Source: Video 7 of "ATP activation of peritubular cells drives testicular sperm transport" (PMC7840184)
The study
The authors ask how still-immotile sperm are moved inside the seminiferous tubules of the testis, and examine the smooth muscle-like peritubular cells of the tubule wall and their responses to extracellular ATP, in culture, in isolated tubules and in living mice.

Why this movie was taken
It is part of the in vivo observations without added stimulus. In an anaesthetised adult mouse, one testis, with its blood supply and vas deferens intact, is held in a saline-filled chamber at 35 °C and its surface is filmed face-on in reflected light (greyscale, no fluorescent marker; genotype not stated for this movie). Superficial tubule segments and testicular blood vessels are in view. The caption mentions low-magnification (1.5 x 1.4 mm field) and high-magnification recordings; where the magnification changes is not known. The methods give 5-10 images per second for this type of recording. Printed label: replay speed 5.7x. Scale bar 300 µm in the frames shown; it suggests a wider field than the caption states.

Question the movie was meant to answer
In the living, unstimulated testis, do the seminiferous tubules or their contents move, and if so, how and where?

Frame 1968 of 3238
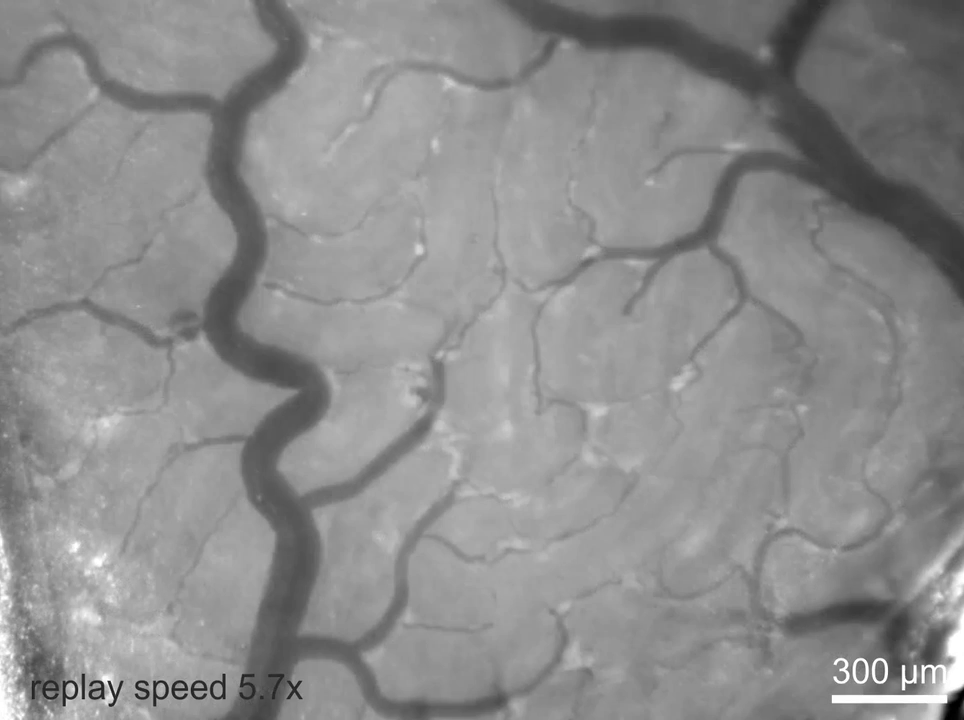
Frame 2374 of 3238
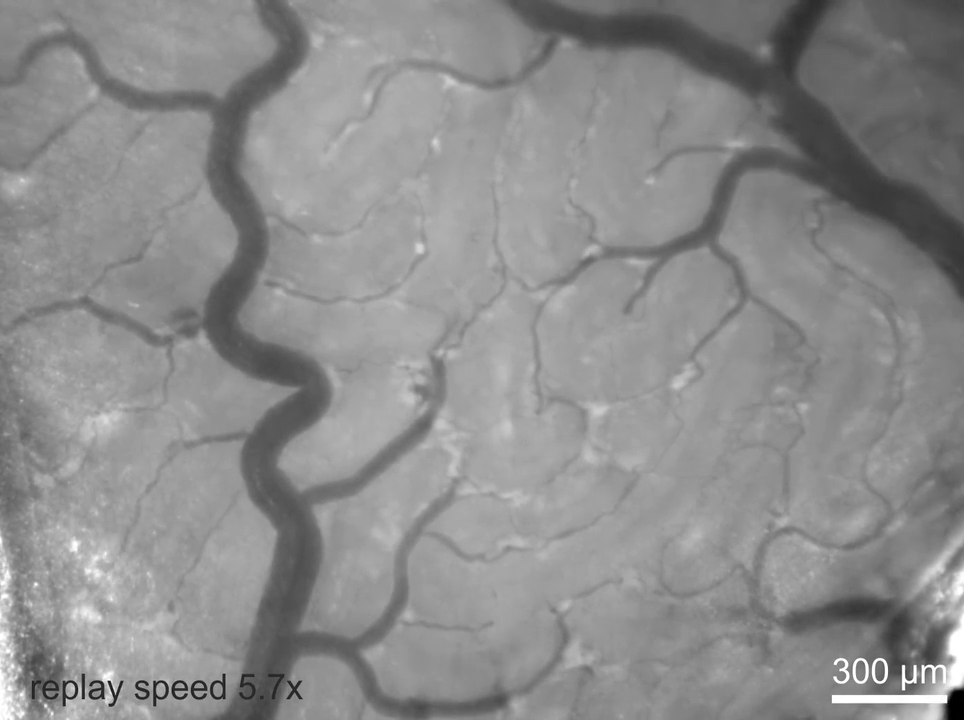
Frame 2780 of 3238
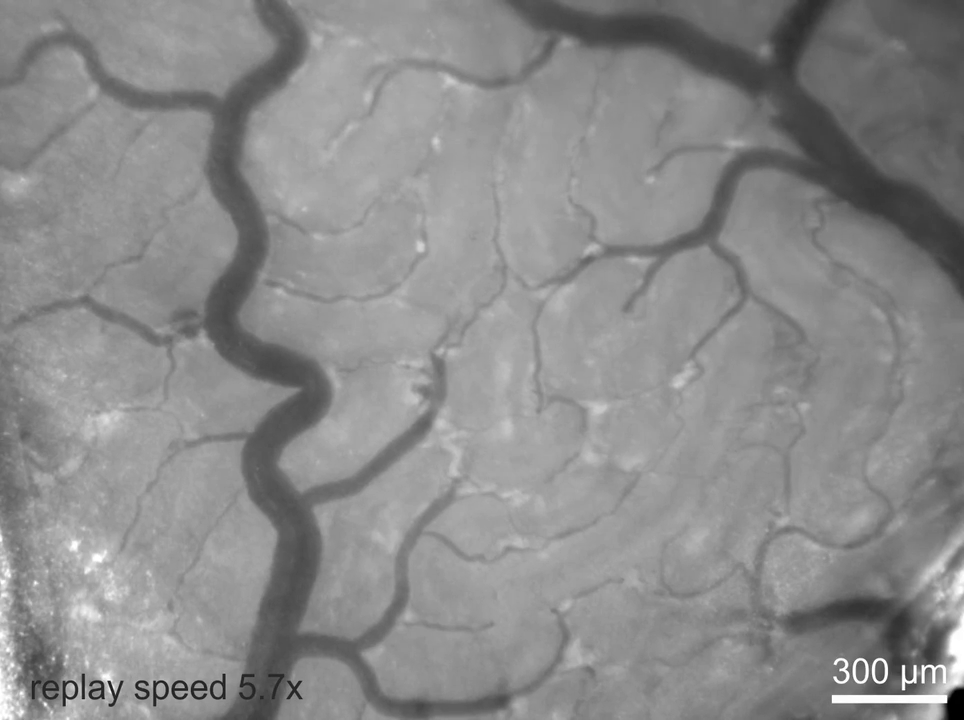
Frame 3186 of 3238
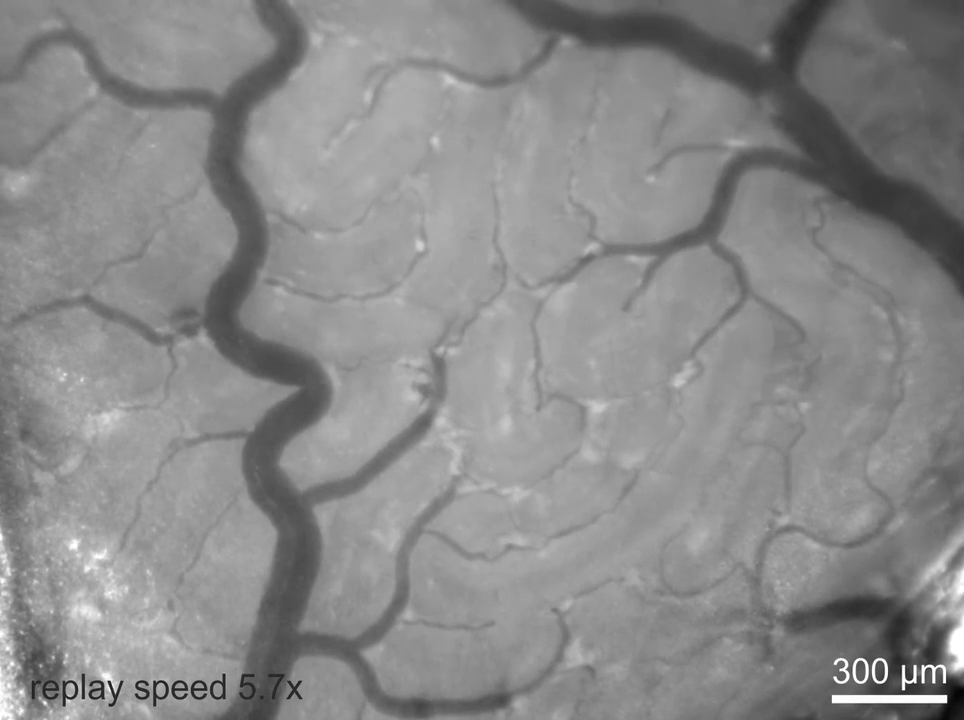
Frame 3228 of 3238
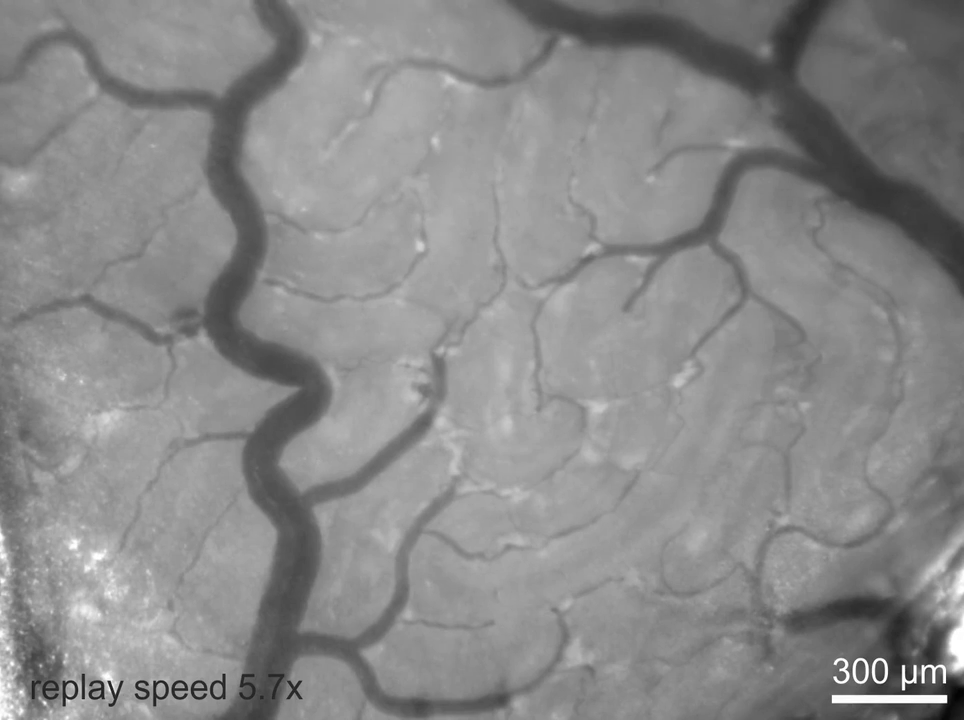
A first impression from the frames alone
One group of loops keeps a nearly clock-like rhythm through the apparent field-wide pause. Seen (event times from my notes; the contact sheets are too sparse to re-time them): these loops contract at about 2077-2101, 2377-2407, 2689-2713 and 3030-3055, so their intervals are roughly 300, 310 and 340 frames. Frames 2755-3019 looked like a pause of the whole field, yet for these loops it is little more than one normal interval. At the printed 5.7x, and if the file plays at 30 frames per second, the period is about one minute. Inference: the quiet may arise because several loops come into phase, not because the whole testis is inhibited. Regular recurrence points to a slow intrinsic oscillator in the peritubular sheath or a rhythmic paracrine input. This revises my earlier reading of the pause.

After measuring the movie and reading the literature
Testis tubule loops contract in four spaced bouts
In a living mouse testis one group of sperm-making tubule loops contracted in four spaced bouts, roughly a minute apart, but one loop fired an extra beat and the recording is too short to call this a clock; a single quiet spell shared across the field was longer than independent timing predicts.

What could not be tested comes first: a clock needs many intervals and this segment gives three or four per loop; a shared lull needs a second recording, and no other movie here is long enough.

In this anaesthetised mouse, superficial tubule loops contract one after another without added stimulus. The first reader proposed that the upright loops above the forked vessel and the sinuous margin loop keep a slow clock, and that a pause of the field is only several loops coming into phase.

All four listed bouts are real. After whole-field shift is removed, the upright loop peaks at frames 2095, 2395, 2701 and 3043 and the margin loop at 2107, 2383, 2713 and 3031. Strain, kymographs and difference images show the loops themselves deforming, and the footage is neither looped nor drifting appreciably.

The clock is not established. The upright loop contracts a fifth time near 2449, almost as strongly as at 2095; its intervals are then 300, 54, 252 and 342 frames, CV 0.54. Even without that beat, the most regular of ten random loops would look as regular in 4-17% of cases, depending on the null. The leading member changes between bouts. On the other side, a pure Poisson process fits poorly for a single loop (p=0.004). An oscillator is untested inference.

The lull is one event. All 14 motion components stay below 20% of maximum for 270 frames, against a median of 60 when their timings are shuffled; none of 5,000 shuffles reached it, and 11 of 14 restart within 66 frames. Against a common influence: stopping is staggered over 330 frames, three components never restart, the preceding record has no excess shared quiet (p=0.92), a stricter cut halves the silence, and with few separated components the p value weakens to 0.001-0.023. It was chosen after viewing, and several components may be one tubule. Chance alignment is disfavoured, not excluded. Vessel width does not change at three sites.

Seconds are uncertain. The close-up clip labelled 4.4x runs 5.7 times faster than the 'real time' clip, so labels may be swapped; at an assumed 30 frames per second the recurrence is about 44-57 s.

The source reports recurrent contractions, bouts and quiescence, plots intervals covering this range, calls tubules unsynchronised and leaves a pacemaker open. A later paper finds few if any highly periodic cells in slices. I judge the recurrence ordinary. The lull deserves a prespecified shuffle test in the original 13-30 minute recordings.

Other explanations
1. Slow intrinsic oscillator or rhythmic paracrine input to this group: 10-15%. For: main peaks 300, 306, 342. Against: extra beat, changing leader, three intervals. Mechanism untested.
2. Shared modulation of the field (paracrine, nervous, systemic, anaesthetic): about 20%; compatible with the main explanation. For: observed silence 270 frames against a shuffled median of 60 (0 of 5,000 shuffles as long); stable over 6, 8 and 10 components at all cuts; p=0.0004 with four merged groups; 11 of 14 components restart within frames 3025-3091; components more than 250 px apart correlate weakly, mean r=0.08, p=0.008. Against: one lull, chosen after viewing; stopping is staggered from 2419 to 2749 and 3 of 14 never restart; before the lull there is no excess shared quiet (30 of 128 samples, 36 expected, p=0.92); second-longest quiet is ordinary (p=0.36), total quiet p=0.10; co-activity variance p=0.22; with only three to five separated components p weakens to 0.001-0.023; components may belong to one folded tubule.
3. Passive tugging by neighbours: under 10% for the four main bouts; plausible for minor peaks. The source marks such movements in Fig. 7B.
4. Drift, refocus, splicing: under 3%.
5. Vessel calibre change: not supported at three sites; lull/other widths 36.6/36.3, 15.4/15.3, 19.0/19.1 px.

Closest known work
Nearest: PMC7840184 (source, opened): same preparation; recurrent contractions, intervals that include about one minute, bouts and quiescence. Left as new: only a per-loop regularity that this movie does not establish, and one shared lull; the paper calls tubules unsynchronised.
PMC13399359 (PLoS Biol 2026, passages opened): calcium events in slices have a broad inter-event CV (0.6±0.3), few if any highly periodic cells; in vivo peritubular transients mostly uncorrelated within and between tubules, though described as showing some periodicity. Differs: calcium, and peritubular signals linked to contractions were excluded.
PMC3765674 (abstract-length report, opened): isolated seminiferous tubules show slow, irregular, fine contractions, unlike regular epididymal ones. Differs: isolated tissue.
No paper found on a lull shared across tubules in vivo (open-access titles and abstracts only).

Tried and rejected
Repeated or spliced footage: none. Two runs failed, on memory and an argument, and were redone. Calibration of frame rate from breathing in the 'real time' clip: no clear peak. Vessel width as driver of the lull: no change. Whole-field rhythm near 650 frames: autocorrelation only 0.11. Synchrony as a general property: not supported by co-activity variance (p=0.22), second-longest quiet (p=0.36), total quiet (p=0.10) or the period before the lull (p=0.92); weak positive distant correlation (r=0.08, p=0.008). Videos 6 and 8 as repeats: too short.

